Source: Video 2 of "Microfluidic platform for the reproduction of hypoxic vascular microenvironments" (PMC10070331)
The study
The authors build a microfluidic device in which oxygen level and medium flow can be set together, and use it to study the movement and shape of human umbilical vein endothelial cells (HUVECs) grown as a confluent monolayer.

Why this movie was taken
It is one of four movies, one per combination of oxygen and flow. From the file order this should be the hypoxic condition without flow (gas with 3% O2 fed to the gas channels, medium still); the frames carry no label, so this is not certain. Phase contrast, single panel, no fluorescent marker. The cells lie on the glass bottom of a 500 µm wide media channel. Beside it is a collagen gel channel supported by PDMS pillars; a 150 µm PDMS wall separates media and gas channels. Images were taken every 10 min for 6 h according to the methods, which fits 37 frames; the supplement says 5 h at 3,600× speed. No clock is printed. Scale bar 100 µm.

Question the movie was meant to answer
How do the cells of the monolayer move over several hours under this condition?

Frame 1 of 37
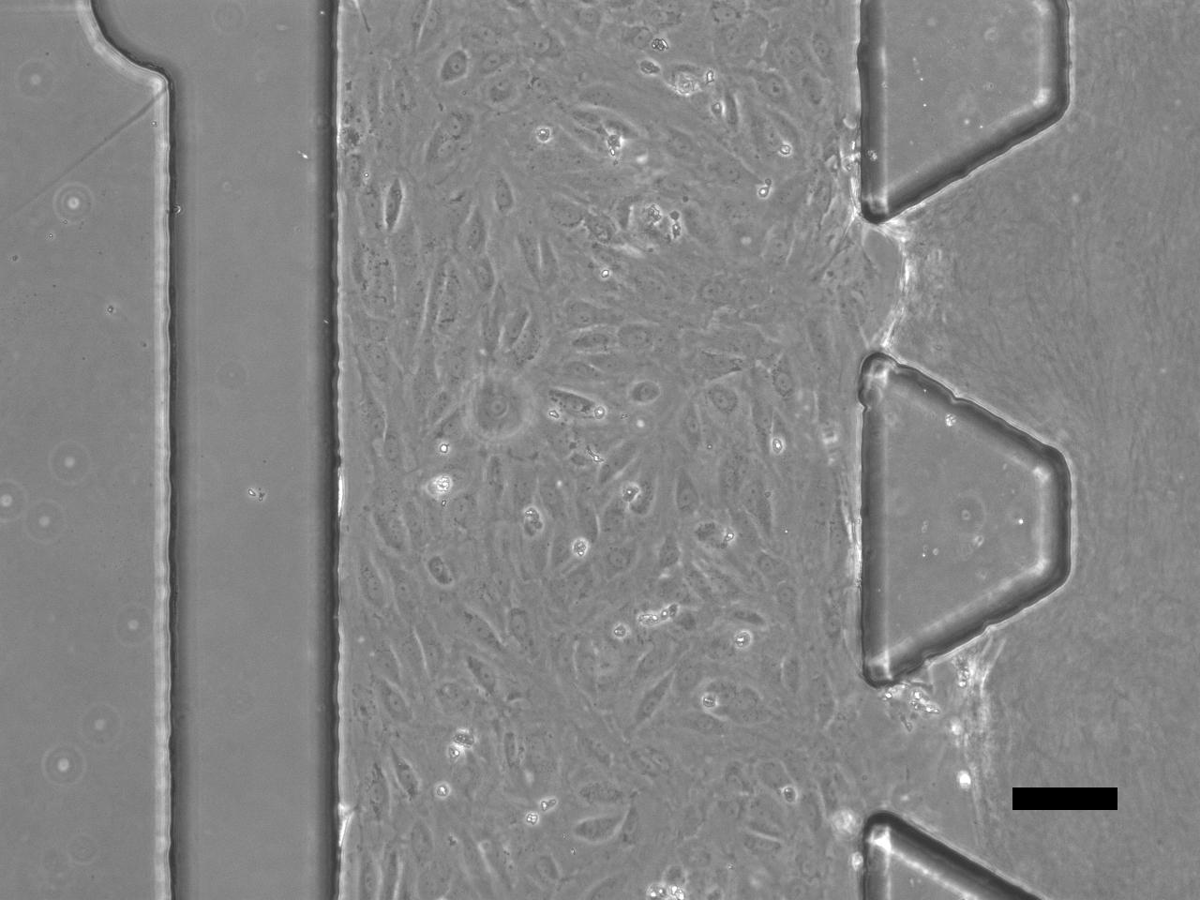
Human umbilical vein endothelial cells form a confluent sheet on the glass floor of the media channel, a simplified vessel lining bordered by a PDMS wall on one side and by collagen gel between pillars on the other. Endothelial cells hold such a sheet together through VE-cadherin junctions tied to actin, yet in culture they keep crawling, each protruding under or beside its neighbours while the junctions remodel. Flow normally gives them a directional cue through shear stress. Here the medium is probably still and the oxygen probably about 3%, supplied by gas diffusing through the PDMS. In related work on HUVEC sheets in a microfluidic device, 2-3% oxygen drew VE-cadherin into the cells, loosened contacts and sped up migration, while HIF-1α in nuclei rose significantly only at lower oxygen (PMC8475594). Looser junctions are therefore the likelier route here, and the test is whether cells move faster or differently without a flow cue.

At the start the sheet has no obvious gaps. Its cells are polygonal to spindle-shaped, with oval nuclei, and point in mixed directions mid-channel, as expected without shear alignment; many beside the PDMS wall lie parallel to it, probably guided by the boundary. Scattered round, refractile bodies on the sheet are probably dying or detached cells, though some could be mitotic. Bright strands at the gel openings are probably cells lining the collagen surface. One frame cannot show motility or a hypoxic response.

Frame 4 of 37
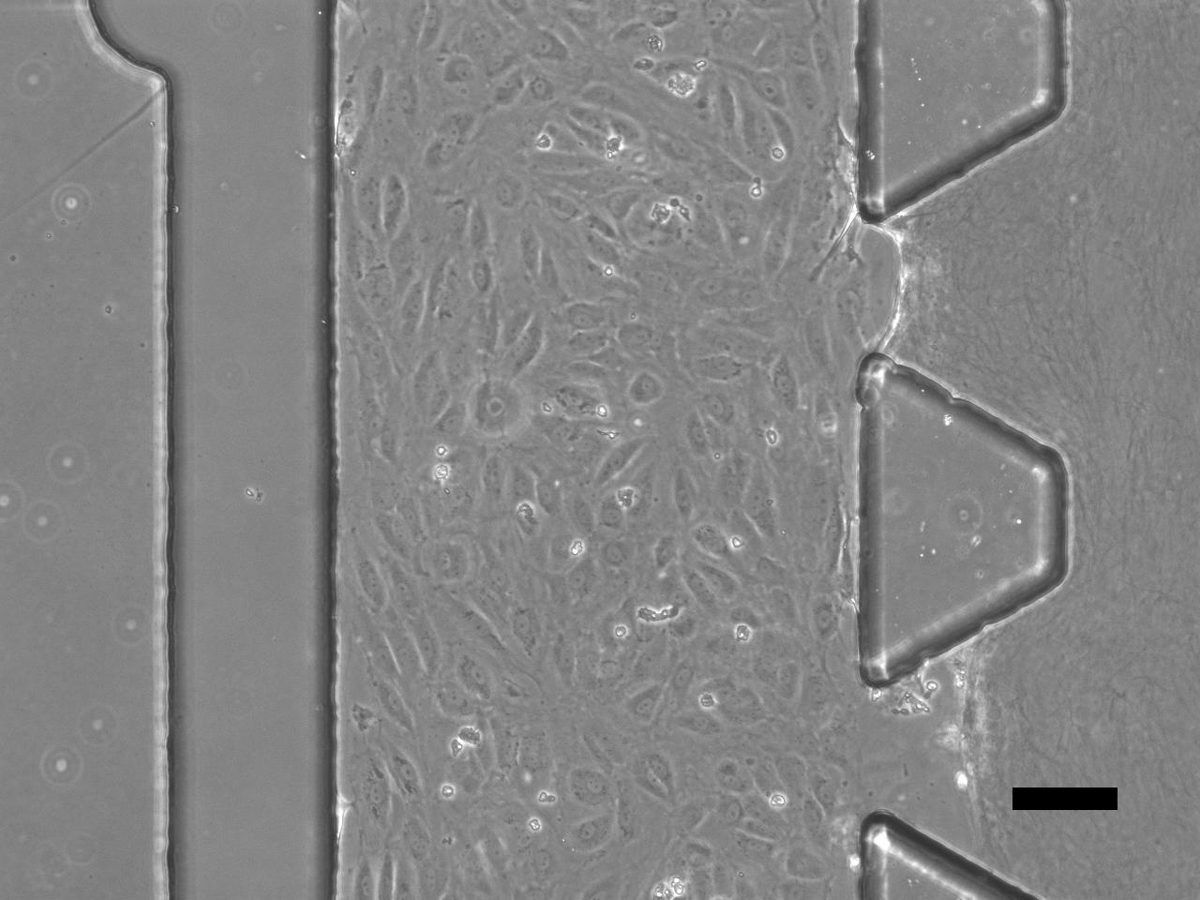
The endothelial cells are crawling within an intact sheet, changing places only slightly over about 30 min. Small round bodies riding on the sheet shift by roughly 10 µm or less, some in opposing directions, and the cells beneath also move modestly. This fits local, uncoordinated motion in which each cell pulls on its substrate and neighbours without a shared flow cue. No gap opens, so junctions are probably remodelling fast enough to keep contact, with no visible sign of hypoxic loosening yet.

One compact, dark cell left of mid-channel spreads into a flatter, rounder shape with a clear nucleus, probably by extending lamellipodia. Near the upper gel opening, cells show thin branched processes at the pillar corner, possibly new protrusions, but sharper focus also makes outlines and collagen fibres clearer throughout. Most refractile bodies persist without dividing, which favours dead or detached cells over mitoses. Thirty minutes is too short to assign any of this to low oxygen.

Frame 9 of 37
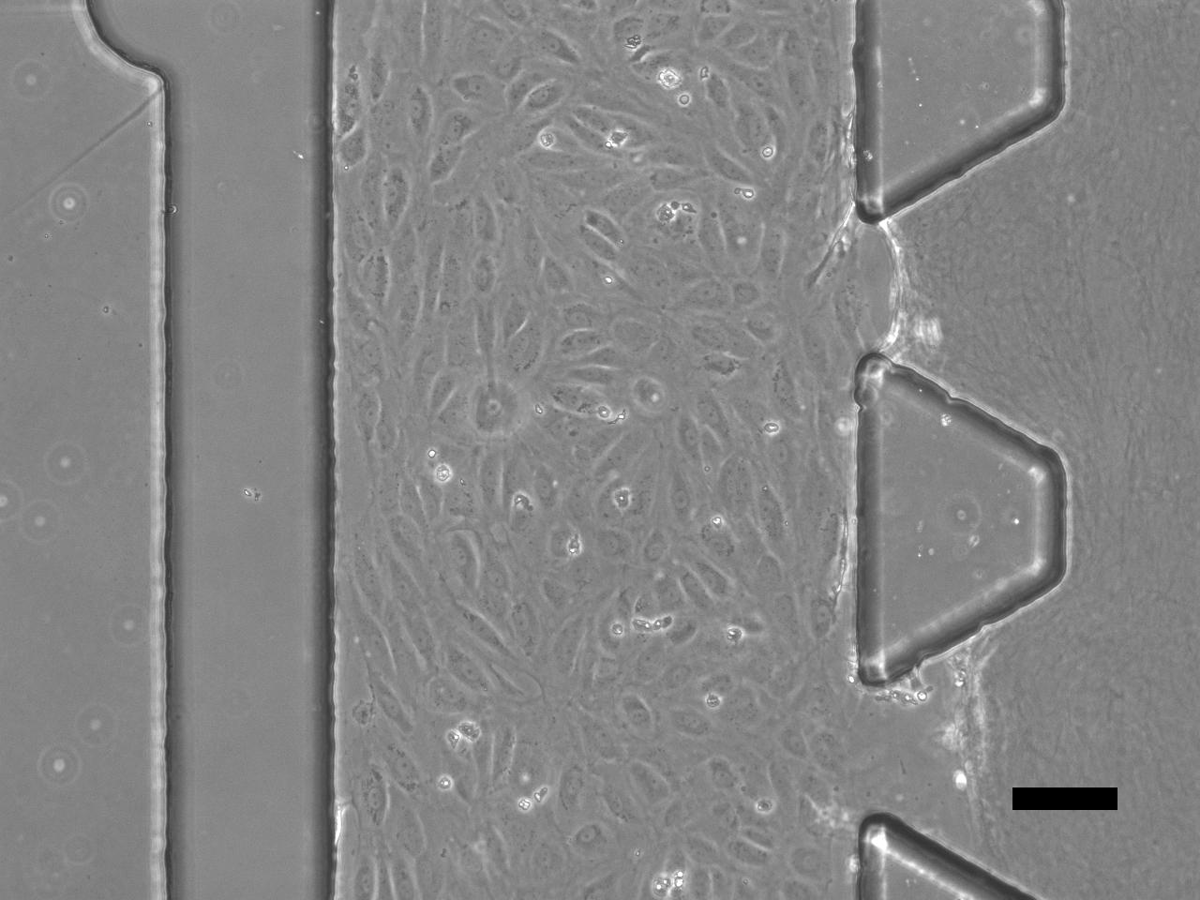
The endothelial cells keep rearranging within an almost closed sheet, and their motion now looks local mid-channel but more ordered at the edge. Most refractile bodies riding on the sheet shift only about 2-10 µm in these 50 min, in differing directions. In a lane roughly 100 µm wide beside the PDMS wall, by contrast, most cells creep along the wall toward its upper-pillar end, at about 2-4 µm/h. A straight boundary probably supplies this cue by orienting the cells. A broad, flat cell left of mid-channel stays fixed to within about 1 µm while spindle-shaped neighbours rearrange around it, perhaps because it adheres strongly.

Contacts are not sealed everywhere. Beside the PDMS wall, and again left of mid-channel, smooth patches a few tens of micrometres long appear, bordered by thin dark cell edges with bright rims. They are probably small openings left where traction outpaced junction repair, although very thin lamellae could look alike.

At the upper gel opening, a bright, blurred body appears on the collagen side of the lining about 20 min in, then persists and shifts slightly. It may be a lining cell rounding up or pushing into the gel, but it lies out of focus, so invasion is unproven. The slanting processes at the pillar corner persist too, favouring real protrusions over a focus effect. None of this can be credited to low oxygen from this movie alone.

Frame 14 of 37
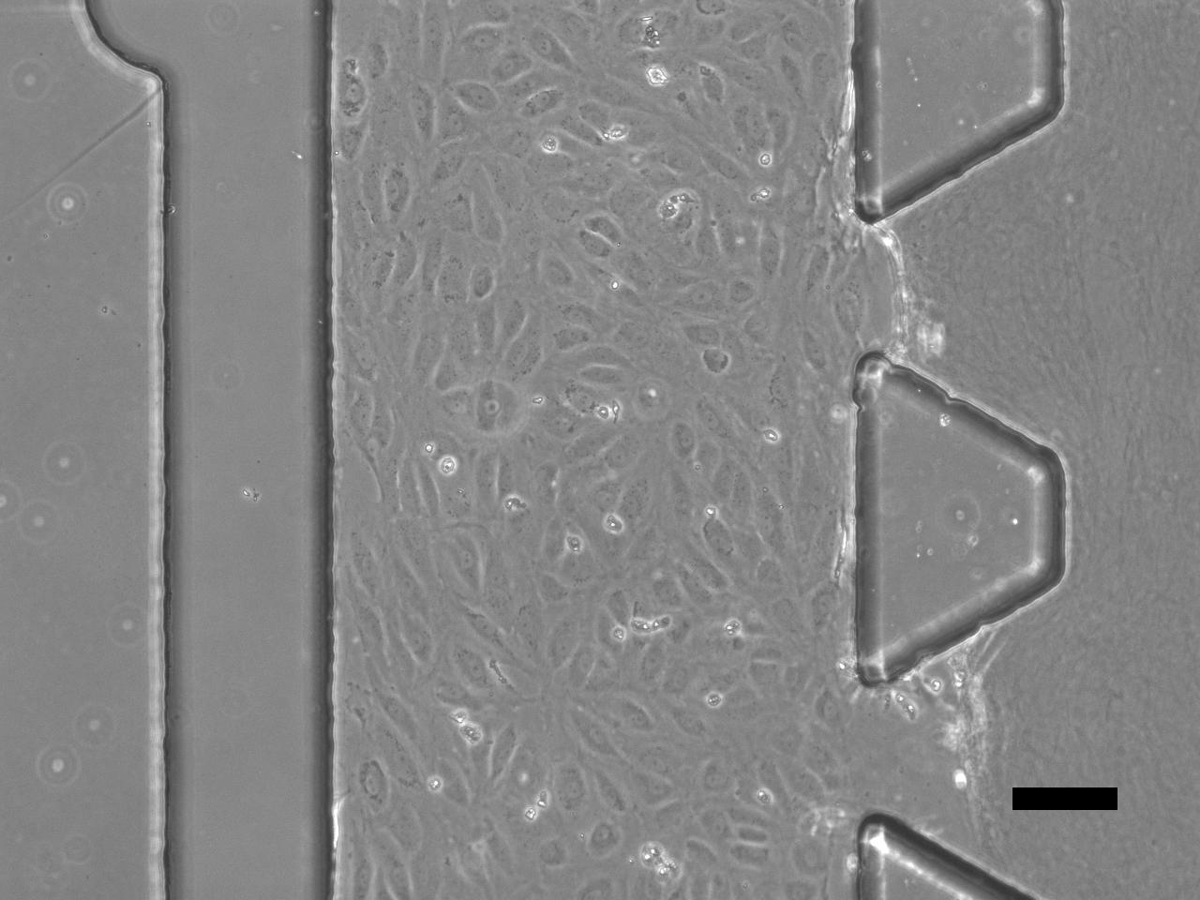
The endothelial sheet is still turning over its contacts locally mid-channel, while the cells beside the PDMS wall share a heading. That lane moves along the wall at about 4-5 µm/h toward the upper-pillar end; outside it, directions cancel almost completely. Most refractile bodies drift about 2-10 µm over these 50 min, a pace no faster than before.

The smooth patch beside the wall widens to roughly 30-40 by 60 µm, framed by a tapering cell with a bright rim. A second one left of mid-channel, about 45 by 25 µm, keeps its rounded outline until it fades in the last frame. If these are openings, cells can pull apart briefly and then close the space again, so the sheet is dynamic rather than perfectly sealed. A thin dark spindle lying along the second patch stands out sharply in the last frame, as if pulling loose from its neighbours.

Right of mid-channel, a granular, spread cell progressively draws in to a compact, sharply outlined form. Actomyosin contraction probably drives this, but early mitotic rounding or the onset of death is also possible. The broad, flat cell left of mid-channel still holds its place.

At the upper gel opening, the slanting processes shorten and swing in against the pillar, mainly in the second half of the interval. This supports real, retractile protrusions and argues against a stable sprout. The blurred body behind the lining has not clearly advanced into the collagen, so invasion remains unsupported.

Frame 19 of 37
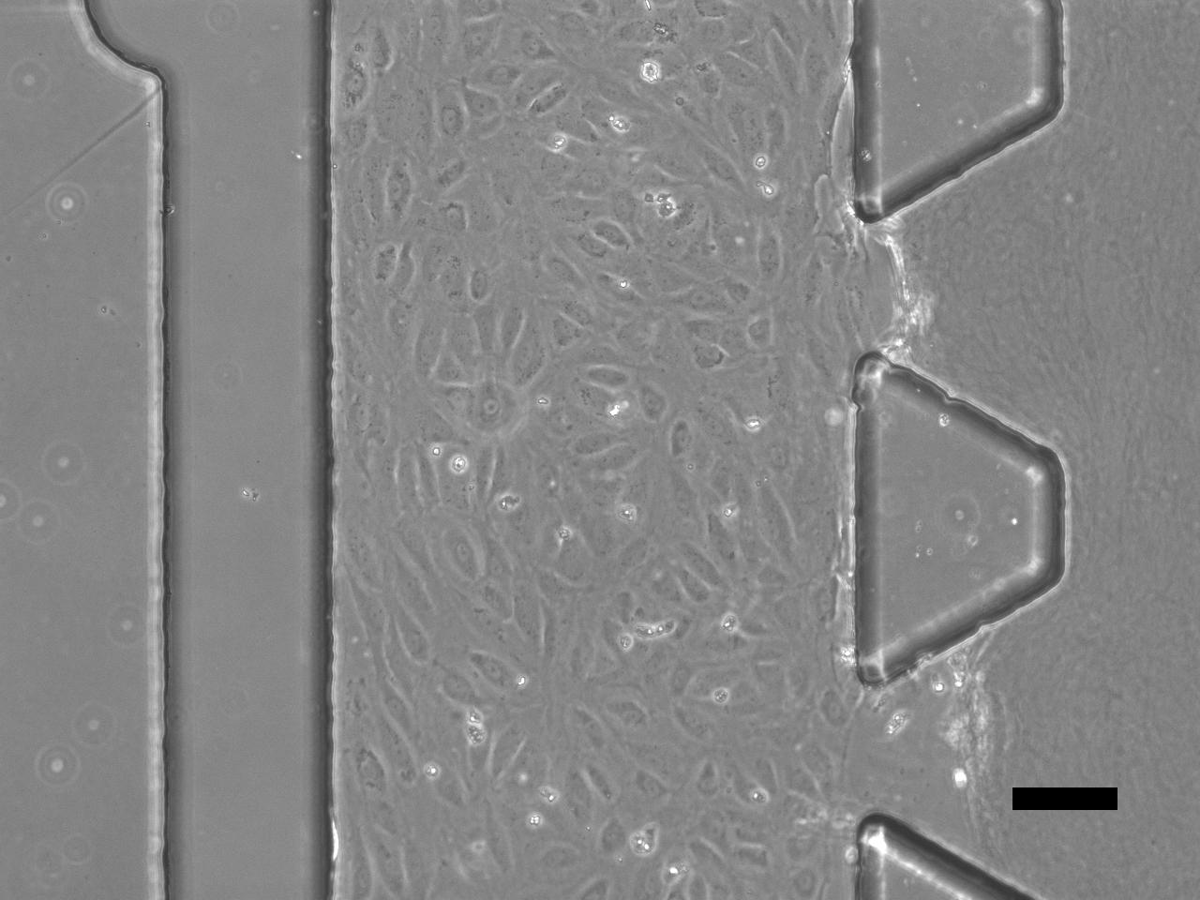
The endothelial sheet is still rearranging by local crawling, and one piece of it appears to come loose. Left of mid-channel, a thin dark spindle beside the fading smooth patch pulls off its neighbours, beads into a dumbbell, then gathers within about 30 min into a small, bright body that drifts away over a living cell. It is probably a torn-off cell process or a small dying cell, and it shows one way the refractile bodies arise. The patch closes over at about the same time, while the one beside the PDMS wall narrows, so neighbours probably spread into both.

Two refractile bodies mid-channel start close together and drift apart, by roughly 10-20 µm each, while many others move 10 µm or less. Cells there are therefore probably pulling in different directions, whereas the lane along the PDMS wall keeps its slow heading. A blurred body, probably a loose cell above the sheet, travels about 30 µm and comes to rest against another, so not every body tracks the cells beneath.

The compact cell right of mid-channel neither rounds up nor divides; it stays attached and becomes more angular. That favours reversible contraction over mitosis or death. The broad, flat cell still anchors its spot.

At the upper pillar, processes fan out again, then an elongated edge bows into the channel, so the lining remains active. The bright body behind it now lies closer to the lining, further weakening the case for invasion.

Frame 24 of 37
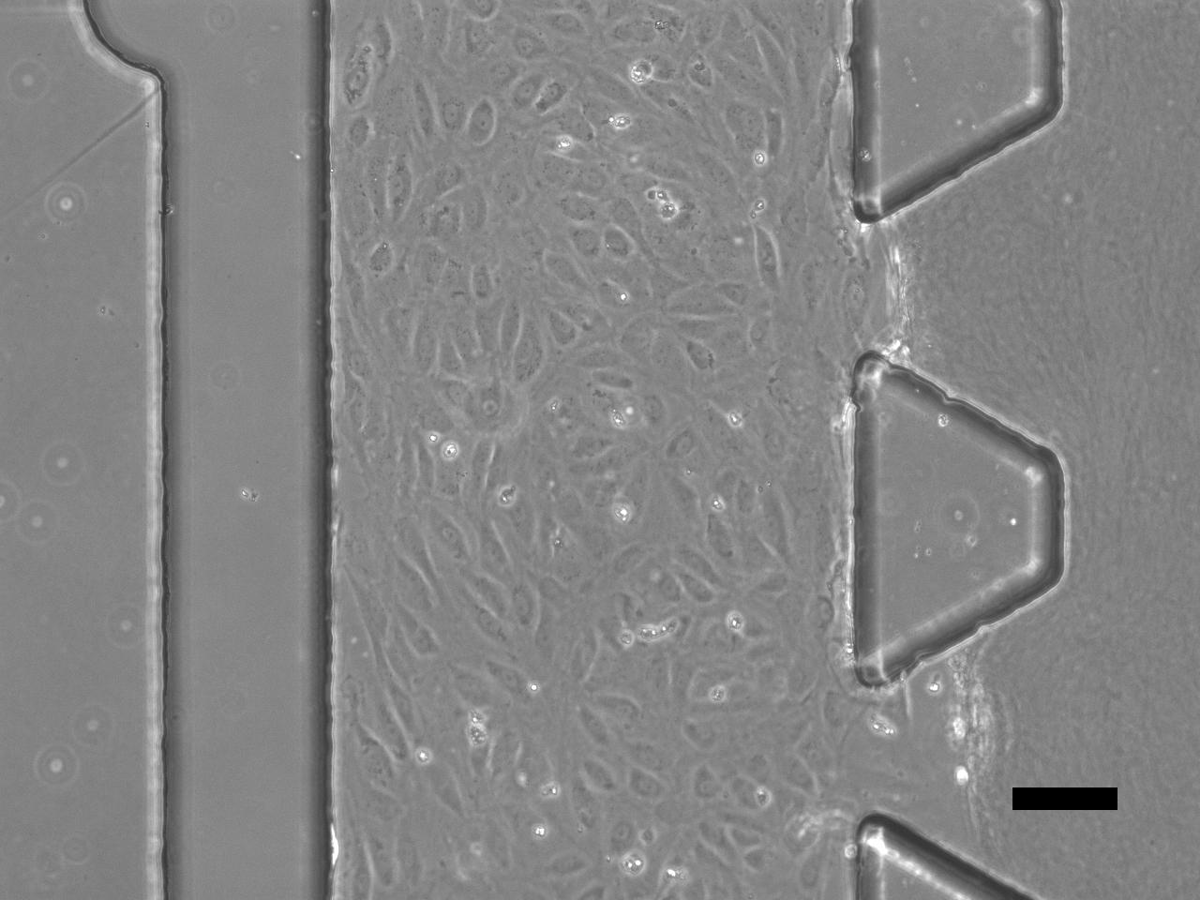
The endothelial cells beside the PDMS wall move most coherently so far, while the rest of the sheet still shuffles locally. Nearly all of the lane within about 100 µm of the wall heads along it toward the upper-pillar end, at about 3-8 µm/h, and spindle-shaped cells just inside it left of mid-channel follow. They lie nearly parallel in a small patch, so shared orientation probably helps neighbours move together. Elsewhere directions cancel; most refractile bodies shift 10 µm or less and a few about 15-20 µm, with no speeding up. The broad, flat cell keeps its place, and the smooth patch at the wall shrinks to a rounded remnant, consistent with neighbours covering an opening.

Near the upper pillar, one spindle-shaped cell becomes sharply outlined and darker, and its nuclear outline is lost by the last frame. It could be contracting or entering mitosis.

The lining at the gel side changes too. Beside the middle pillar, a smooth, blurred round body becomes irregular and elongated against the wall, probably a rounded cell attaching or respreading. In the upper opening, the bright body behind the lining compacts, then is no longer distinct as the lining narrows and material gathers at the lower pillar corner. This suggests it rejoined the lining, further weakening the case for invasion, though focus blur hides its fate.

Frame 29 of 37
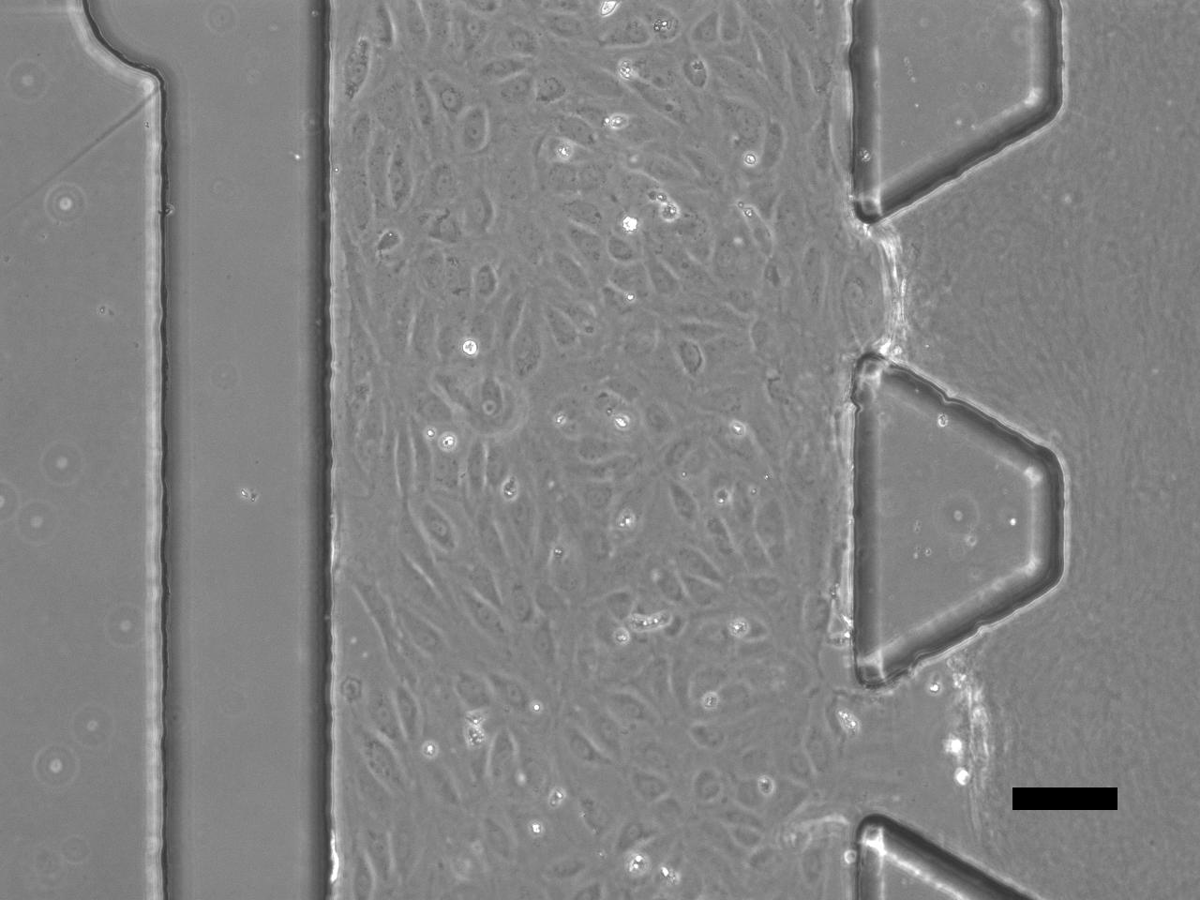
Two endothelial cells appear to die and another probably divides, all within the sheet and within about 40 min. Just above the broad, flat cell, one cell turns granular and blebs, rounds up, becomes bright and knobbly, then shrinks from about 25 to 15 µm within roughly 20 min. Nearer mid-channel toward the upper pillar, another becomes granular, then compact, about 10 min after the first has rounded. Blebbing followed by shrinkage, with no daughter cells, favours apoptosis over mitosis, though no death marker confirms it. In other monolayers, neighbours close the space with lamellipodia and an actomyosin cable while a dying cell is pushed out (PMC7810754); something similar could explain why no hole opens here.

The spindle-shaped cell near the upper pillar follows a different course. A bright bar crosses its middle, as a chromosome plate might; then the cell pinches and blebs at about 20 min. By 40-50 min two small cells with dark, compact nuclei lie end to end where one stood, their centres moving from about 30 to 40 µm apart. This is the sequence of mitosis in a cell that never rounds fully, probably because it stays tightly attached; DNA is not labelled.

The wall lane still moves along the PDMS at about 4-7 µm/h, while bodies elsewhere drift mostly 10 µm or less in mixed directions. The upper gel lining draws into a tighter bundle, probably through contraction. Low oxygen may not be the cause of the deaths, because scattered death also occurs in ordinary cultures.

